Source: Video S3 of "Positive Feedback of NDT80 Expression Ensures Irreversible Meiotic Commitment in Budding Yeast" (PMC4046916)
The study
The authors put budding yeast (Saccharomyces cerevisiae, W303) in microfluidic chambers, start meiosis with sporulation medium, then flow in nutrient-rich complete medium at different meiotic stages and follow single cells. They test the role of the transcription factor Ndt80, which turns on genes for the meiotic divisions.

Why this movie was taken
It is an example from the strain in which NDT80 is driven by the GAL1,10 promoter and switched on with estradiol. Complete medium, which has glucose and no estradiol, was added when this cell was in metaphase I; the exact frame is not stated. Green shows both GFP-Tub1 (tubulin, marking spindles) and Zip1-GFP (synaptonemal complex, present in prophase I), told apart by shape. Green is overlaid on a DIC image (grey, cell outlines). Single panel; images every 10 min for 490 min, at 25 °C, projected from 4 to 7 z-sections. No clock or scale bar is visible in the frames supplied.

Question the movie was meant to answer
What does a cell with inducible NDT80 do after nutrients return in metaphase I, judged from its spindles and cell shape?

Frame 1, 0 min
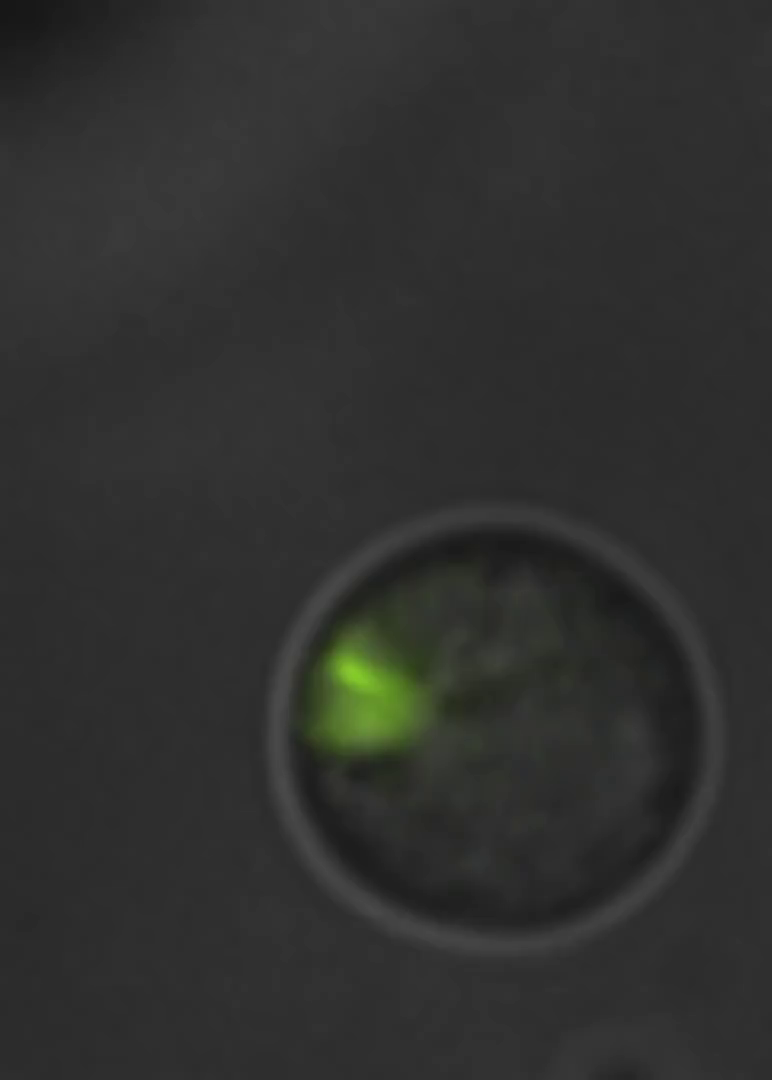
This is a single diploid budding yeast cell that starvation has pushed into meiosis. In prophase I its homologous chromosomes pair and recombine, held together by the synaptonemal complex, of which Zip1 is a central component. Ndt80 then switches on the genes for exit from prophase, including the polo kinase Cdc5, which promotes Zip1 removal, and the cyclins that drive spindle assembly and both divisions. In wild-type cells Ndt80 also boosts its own transcription. Here estradiol drives NDT80 through the GAL1,10 promoter, so complete medium, with glucose and no estradiol, should shut off new Ndt80 synthesis. The experiment asks whether a cell already in metaphase I still finishes meiosis or goes back to budding.

At present the cell is in prophase I or just leaving it, with one undivided nucleus. It is round and has no bud, and a broad haze of GFP fills a compact region pressed against the cortex, most likely Zip1-GFP in the nucleus. The short bright bar along one side of that region is probably GFP-Tub1 in a short microtubule array or young spindle, although a Zip1 aggregate could look similar. No elongated anaphase spindle is present, so neither meiotic division has begun to separate chromosomes.

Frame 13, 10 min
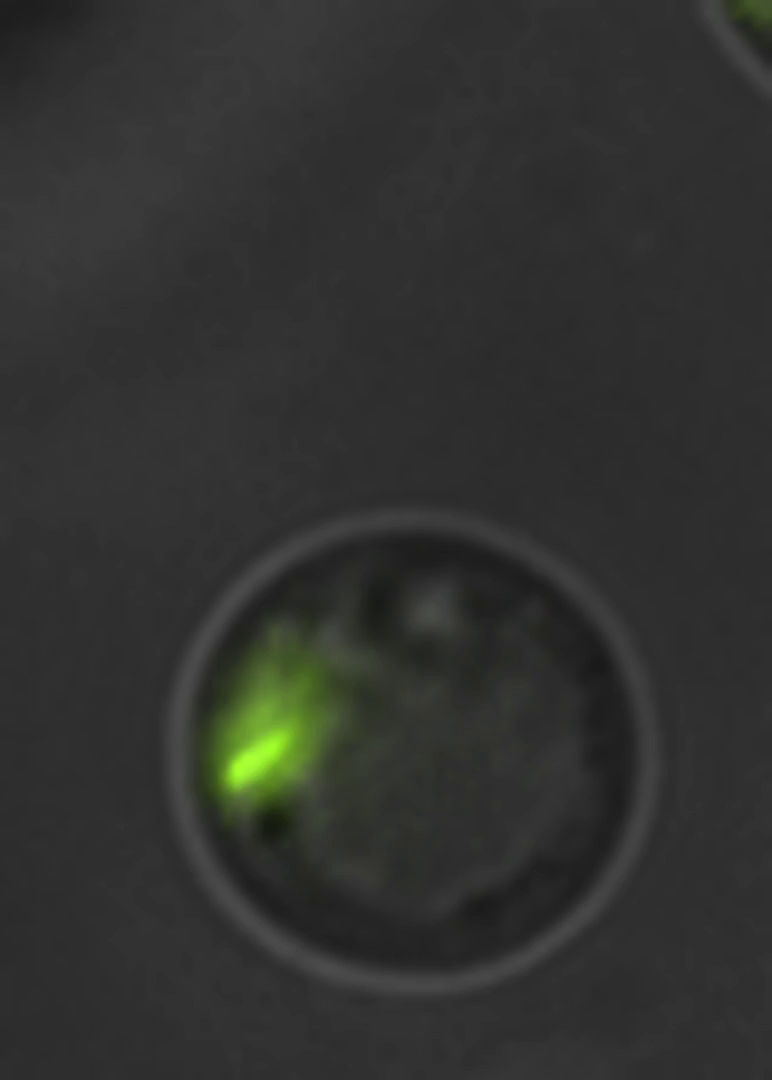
The cell is most likely still in prophase I, with its synaptonemal complexes in place and its spindle poles not yet separated. The nuclear haze has not faded: it spreads further along the cortex and its total signal is higher than at 0 min, though focus may add to this. In wild-type yeast Zip1-GFP usually disappears about 15 min before the spindle poles separate (PMC3873974), so a haze this strong argues against metaphase I.

The bar on the nucleus is now brighter and more sharply defined, after appearing briefly as a compact spot. This supports GFP-Tub1 over the Zip1 aggregate considered earlier. In a companion movie with labelled poles, the same bar within a haze carries a single pole at one end, so this is probably an array growing from duplicated but unseparated spindle pole bodies, with the spot being the same array seen end-on. A very short spindle overlying residual Zip1 cannot be excluded, and some of the haze may be unpolymerised tubulin. Anaphase I has not begun.

The cell is still unbudded. Its outline looks slightly wider, perhaps from swelling or refocusing, which alone does not show that nutrients have arrived.

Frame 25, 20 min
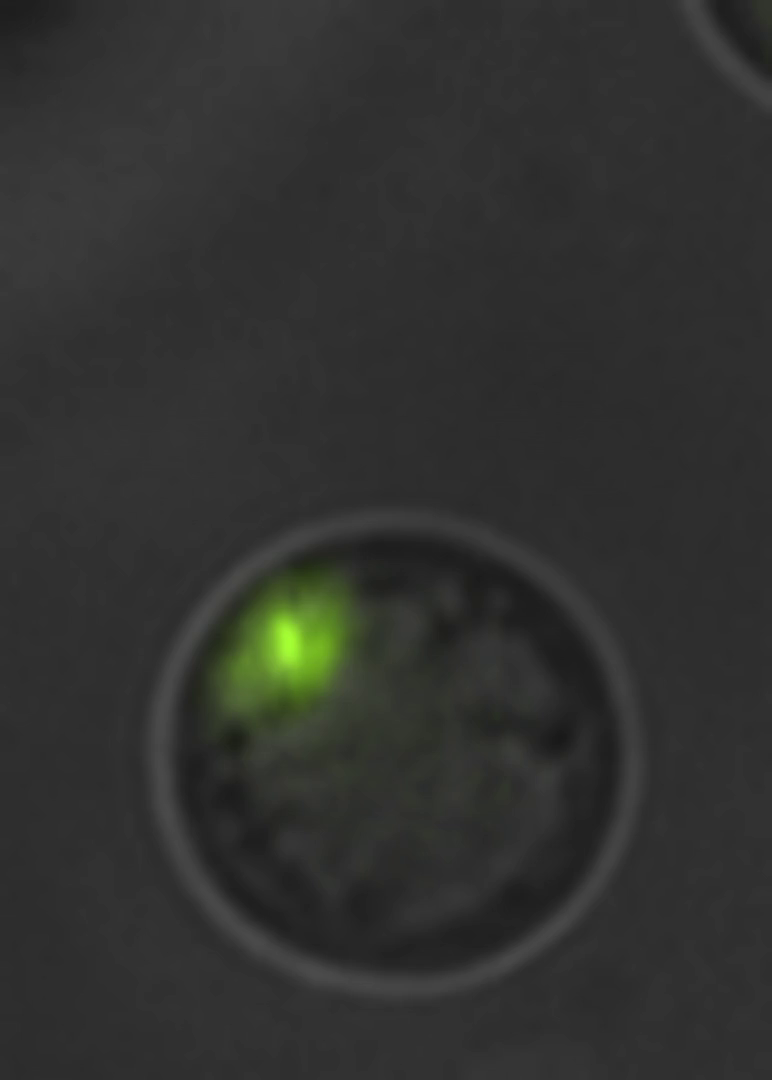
The cell is still holding a compact microtubule array inside one Zip1-rich nucleus, most likely in prophase I, with no sign of anaphase I. The GFP-Tub1 bar has swung to a new angle and looks shorter, but it remains a single structure within one nuclear region. Tilt toward the viewer could account for the shortening, so this is not evidence that the array is disassembling.

The nucleus has shifted along the cortex and the bar now lies nearer the middle of the haze. Astral microtubules and motors can move and turn a nucleus, but a dark granule beside it has moved the same way, so the whole cell may simply have rolled. The haze travels with the bar and is about as strong as before, which supports a nuclear pool of Zip1-GFP that has not been lost, though free tubulin may contribute.

The cell remains round and unbudded, so no return to growth is visible, and nothing here shows whether complete medium has arrived.

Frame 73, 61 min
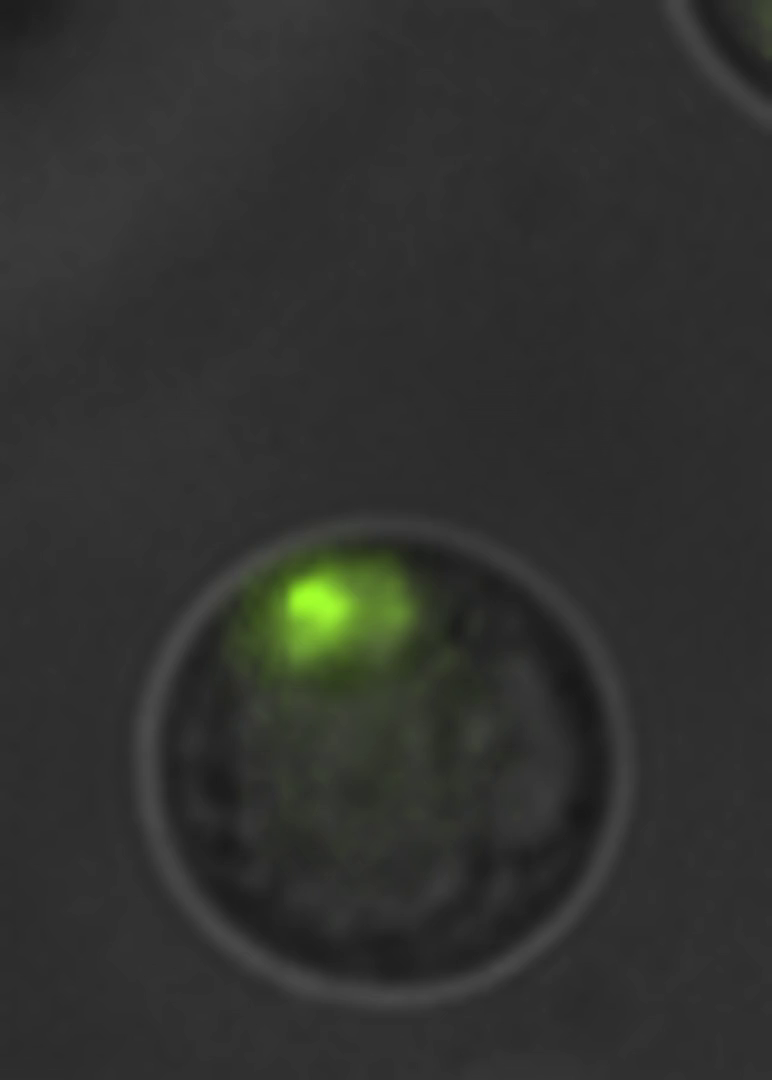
The cell has not begun anaphase I and is most likely still in prophase I. One nuclear region still holds a single compact GFP-Tub1 structure, which alternates between a rounded focus and a short bar without lasting elongation. A microtubule array around spindle pole bodies that have not yet separated would do this as it turns, although a short tilting spindle could look similar.

The strong nuclear haze has now lasted an hour without weakening, so much of the Zip1-GFP probably remains and the synaptonemal complex has probably not been dismantled.

The nucleus moves back and forth along the cortex and its haze changes from oval to compact to lobed. In other studies of yeast prophase I, actin-based pulling on telomeres through the nuclear envelope moves chromosomes and distorts the nucleus (PMC8656277). That may contribute here, although cell rolling and focus shifts could also explain it at this frame interval.

The cell remains round and unbudded, so it shows no return to growth.

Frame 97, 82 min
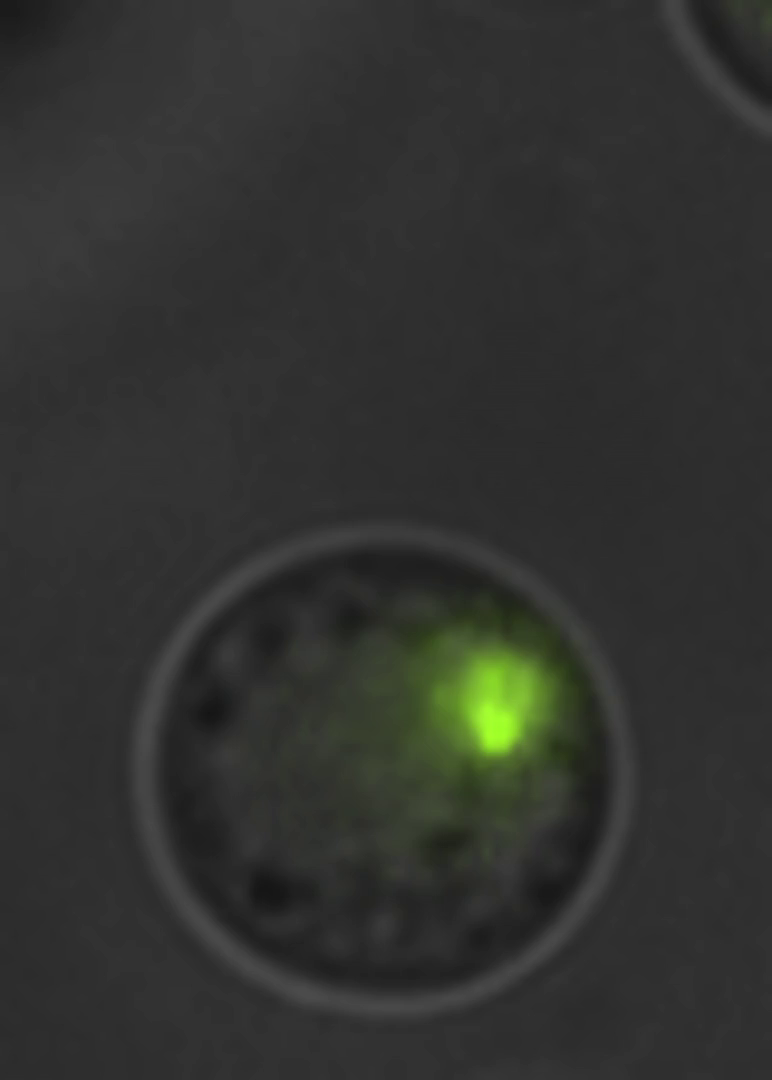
The cell still has not entered anaphase I, and its microtubules now look more like an array from one pole than a two-ended spindle. GFP-Tub1 first forms a bar across much of the nucleus, brightest at the end near the cortex and tapering inward. It then becomes a bright focus at the nuclear edge with fainter strands fanning into the haze. Duplicated but unseparated spindle pole bodies would produce this, favouring late prophase I, before cyclin–CDK activity drives pole separation. A tilted metaphase I spindle overlying residual Zip1-GFP remains possible.

The nucleus stays in place at first, then ends up well around the cortex within one frame interval. Because the granules and vacuole outline are rearranged too, cell rolling or internal reorganisation probably contributes, not nuclear movement alone.

The haze is rounder but has not weakened, its total signal being as high as at any earlier time, so Zip1 has not yet been lost. The cell remains round and unbudded, with no visible response to nutrients.

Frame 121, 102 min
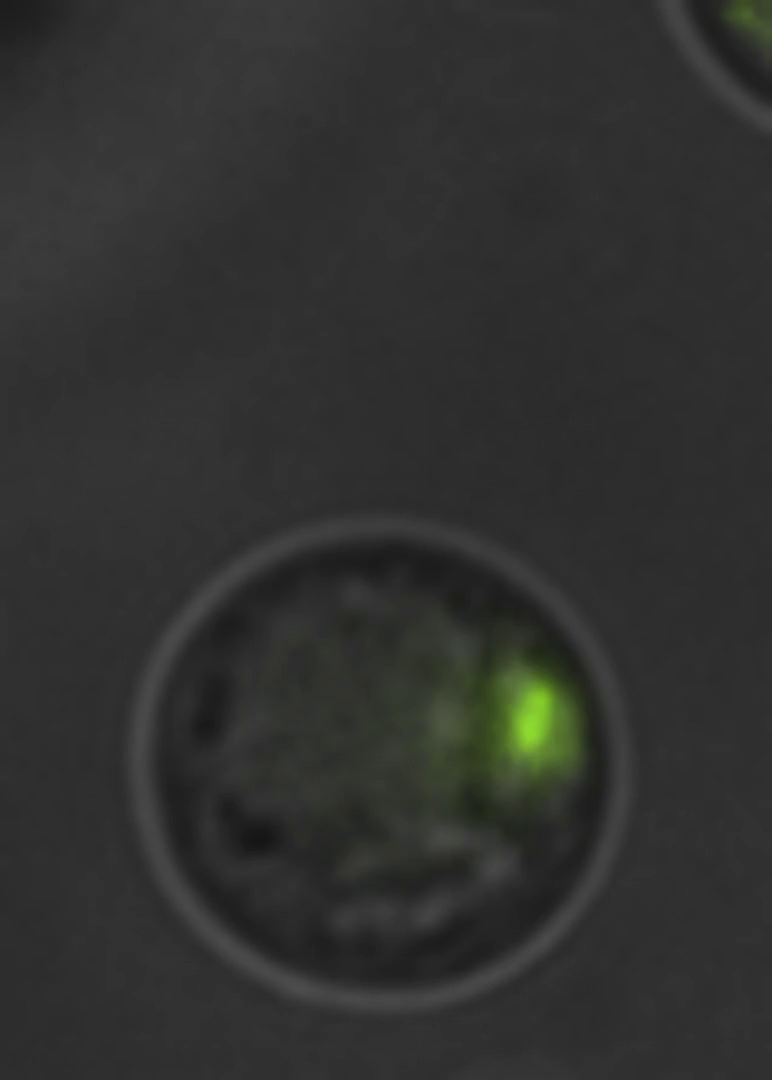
The cell may now be leaving prophase I and assembling a short metaphase I spindle. GFP-Tub1 goes from the lopsided focus to a rounded spot in the middle of the haze, then to a short bar of fairly even brightness along the cortex, without the fan of strands. That fits two separated poles better than a one-pole array, although similar bars have come and gone before.

The nuclear haze, still broad at 92 min, is clearly smaller and fainter by 102 min. If this lasts, it probably reports Zip1-GFP loss as Ndt80-induced Cdc5 promotes synaptonemal complex disassembly. One frame is not enough, because the cell interior also looks different, so a focal shift or rolling could remove out-of-focus signal.

The nucleus lies flattened against the cortex, perhaps pressed there by a large vacuole filling the cell centre. Homologs have not separated in anaphase I, and the cell remains round and unbudded.

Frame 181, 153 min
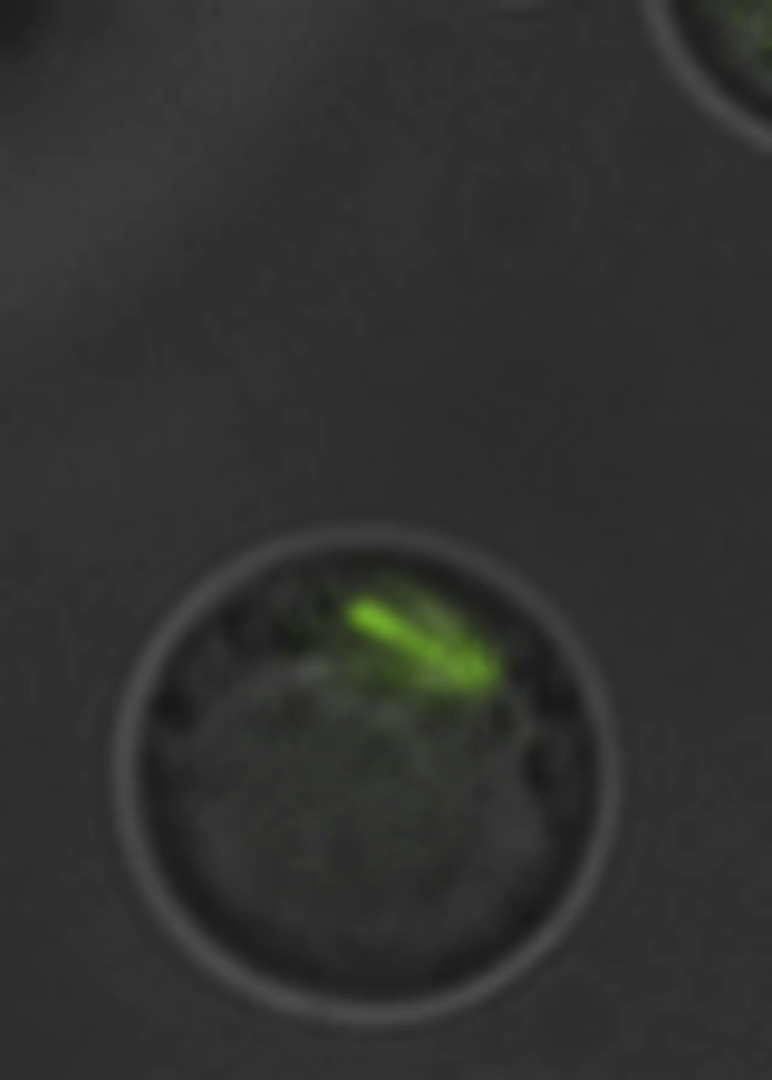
The cell has now most likely built a bipolar metaphase I spindle, and could be just starting to elongate it. GFP-Tub1 shortens to a bright focus, extends to a bar, collapses to a focus again at 145 min, then becomes a straight bar about a third of the cell's width, the longest so far. The foci are bright and the long bars dimmer, as expected if one spindle tips between end-on and side-on views. The last increase may therefore be rotation into view, early anaphase I, or both; a single frame cannot separate these.

The nuclear haze stays mostly confined around the spindle, supporting the Zip1-GFP loss suggested at 102 min, but some remains along one side, either residual Zip1 or free tubulin.

The nucleus travels along the cortex beside what is probably a large, smooth-looking vacuole. It has not visibly divided, and the cell is still round and unbudded, so no return to growth is seen.

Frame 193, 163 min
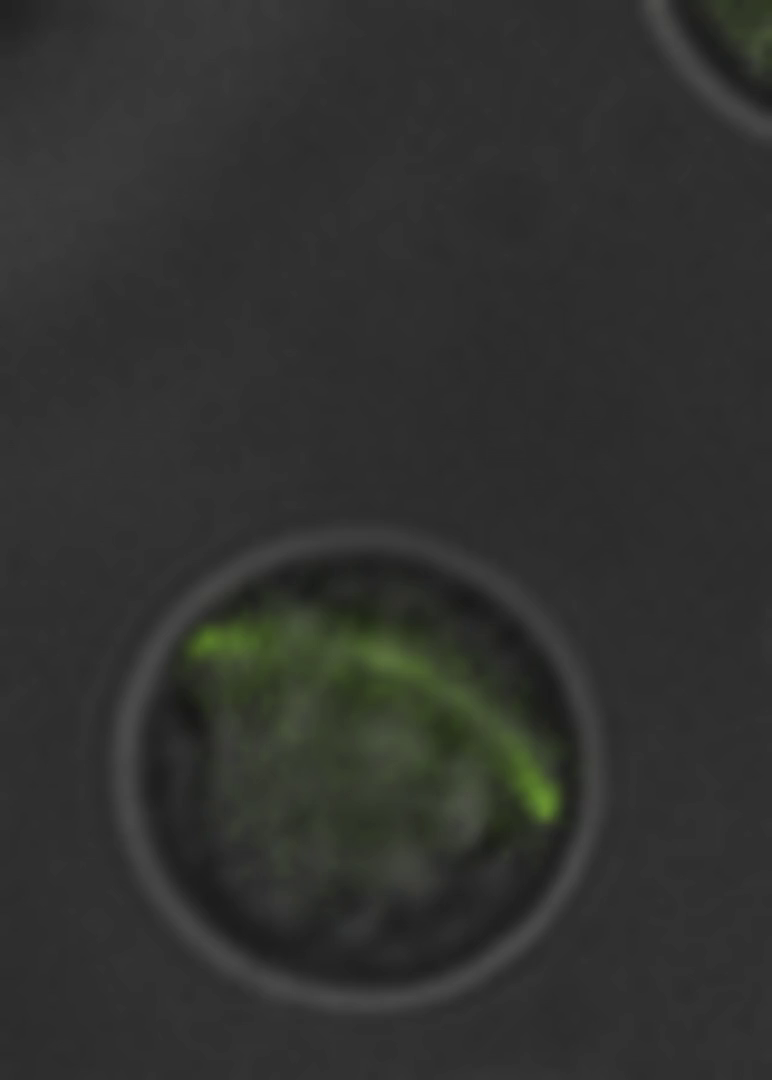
The cell has entered anaphase I and is separating its homologous chromosomes. The GFP-Tub1 spindle has more than doubled in length and now arcs across most of the cell, far too much for a short spindle merely rotating into view. This supports a bipolar metaphase I spindle at 153 min, perhaps already starting to elongate. From other work, APC/C-Cdc20 triggers securin destruction, and separase then cleaves cohesin on chromosome arms while sister centromeres stay protected.

The spindle is brightest at its ends and thin between them, as expected when few interpolar microtubules slide apart to drive the poles outward. A dim stretch near one pole could be thinning, early breakage or loss of focus. The spindle bends probably because the cortex and vacuole confine it.

The remaining compact haze has dispersed as the nucleus stretches. Complete medium was added in metaphase I, so it has arrived by now and has not prevented this division. The cell remains unbudded.

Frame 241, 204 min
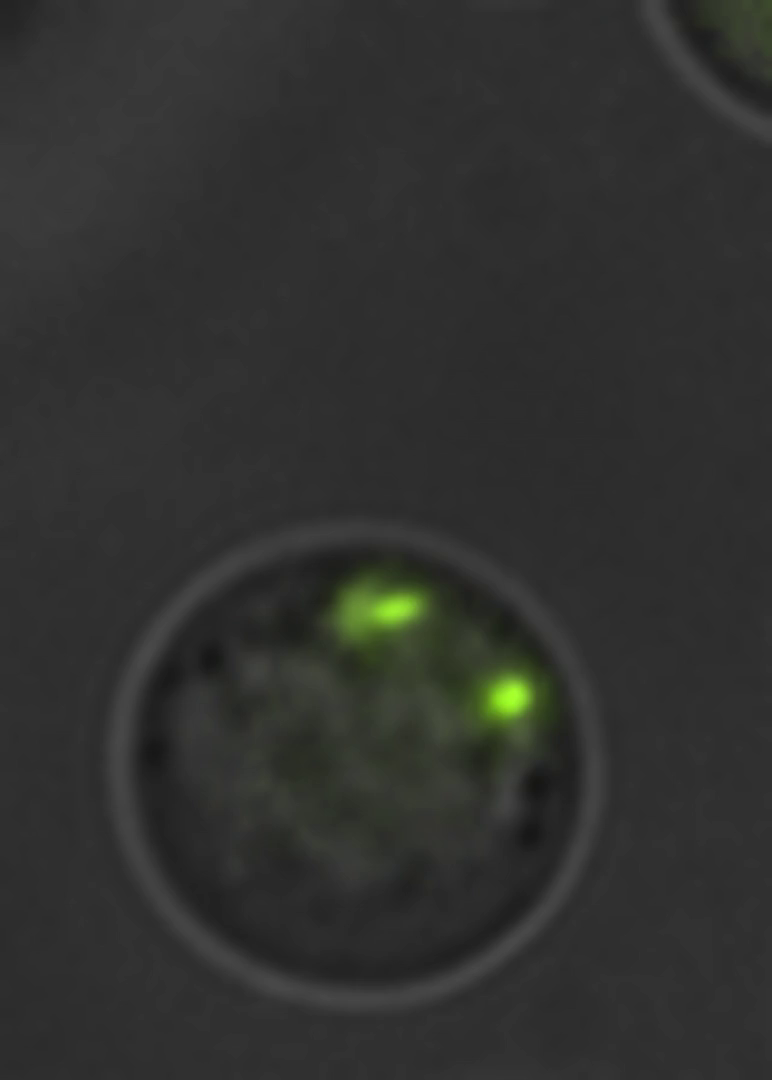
The cell has finished anaphase I and has probably assembled two meiosis II spindles, one at each former pole. By 177 min the long GFP-Tub1 spindle is gone, replaced by two compact, much brighter structures, as expected when a thin array disassembles and its tubulin is packed into short, dense ones. By 197 min both are short bars, and their alternation between bar and spot fits tilting spindles. Arrays on single, unseparated pole bodies could look similar, so metaphase II is likely but not proven. No second elongation is visible.

The two structures draw steadily together, from about half a cell diameter apart to about a third by 204 min. In other studies the yeast nuclear envelope stays continuous between the divisions, so the lobes may recoil once the spindle no longer props them apart; cell rolling could also shorten the apparent distance.

The cell remains unbudded. Nutrients have been present since metaphase I, so Ndt80 products made earlier have probably carried it this far, but this does not yet show that meiosis II will finish.

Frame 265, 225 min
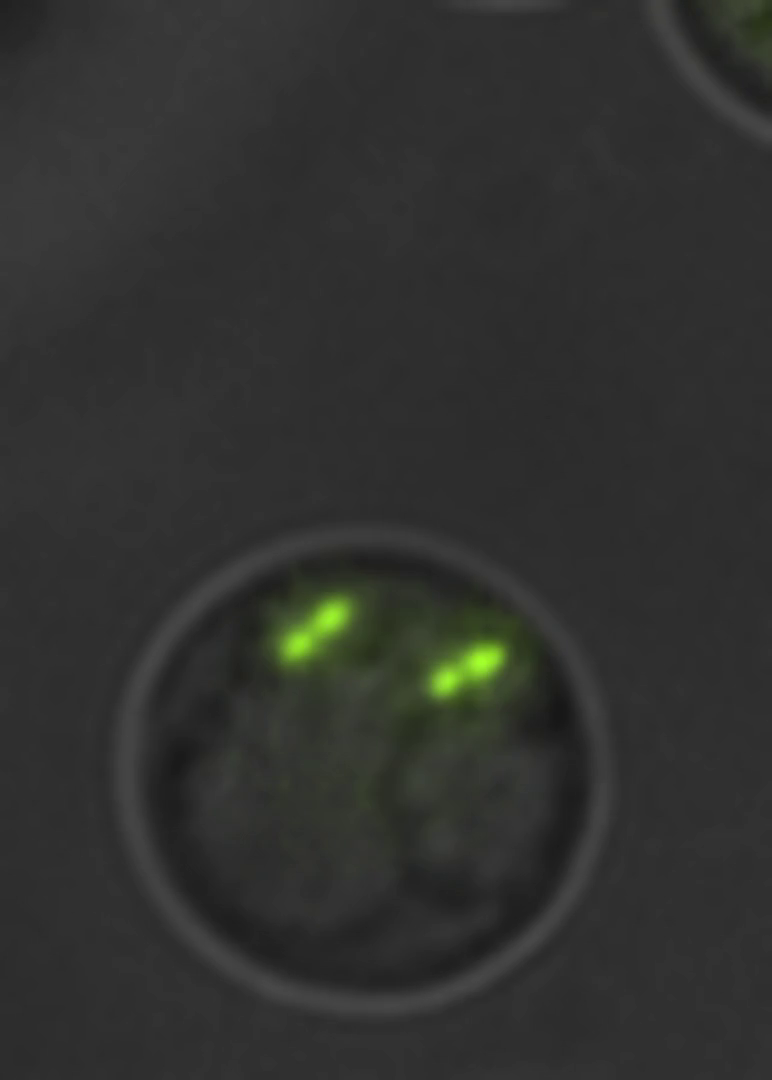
The cell is in metaphase II, with a bipolar spindle in each of the two nuclear lobes left by anaphase I. Both GFP-Tub1 structures are now short bars with two bright ends and a dimmer middle, which makes single-pole arrays, left open at 204 min, much less likely. In other studies of yeast metaphase, short kinetochore microtubules crowd near each pole while only a few interpolar microtubules bridge the centre, which would give this pattern. Each spindle therefore probably holds sister chromatids under tension, with protected centromeric cohesin still resisting separation. Very early anaphase II could look similar, but neither spindle has clearly elongated.

One spindle looks like a bar by 214 min while the other is still a lopsided focus; tilt could explain that difference, so they need not be out of step.

The spindles stay about as far apart as at 204 min, so the lobes are not drawing closer. The cell remains unbudded and has built the meiosis II machinery, with no visible return to growth.

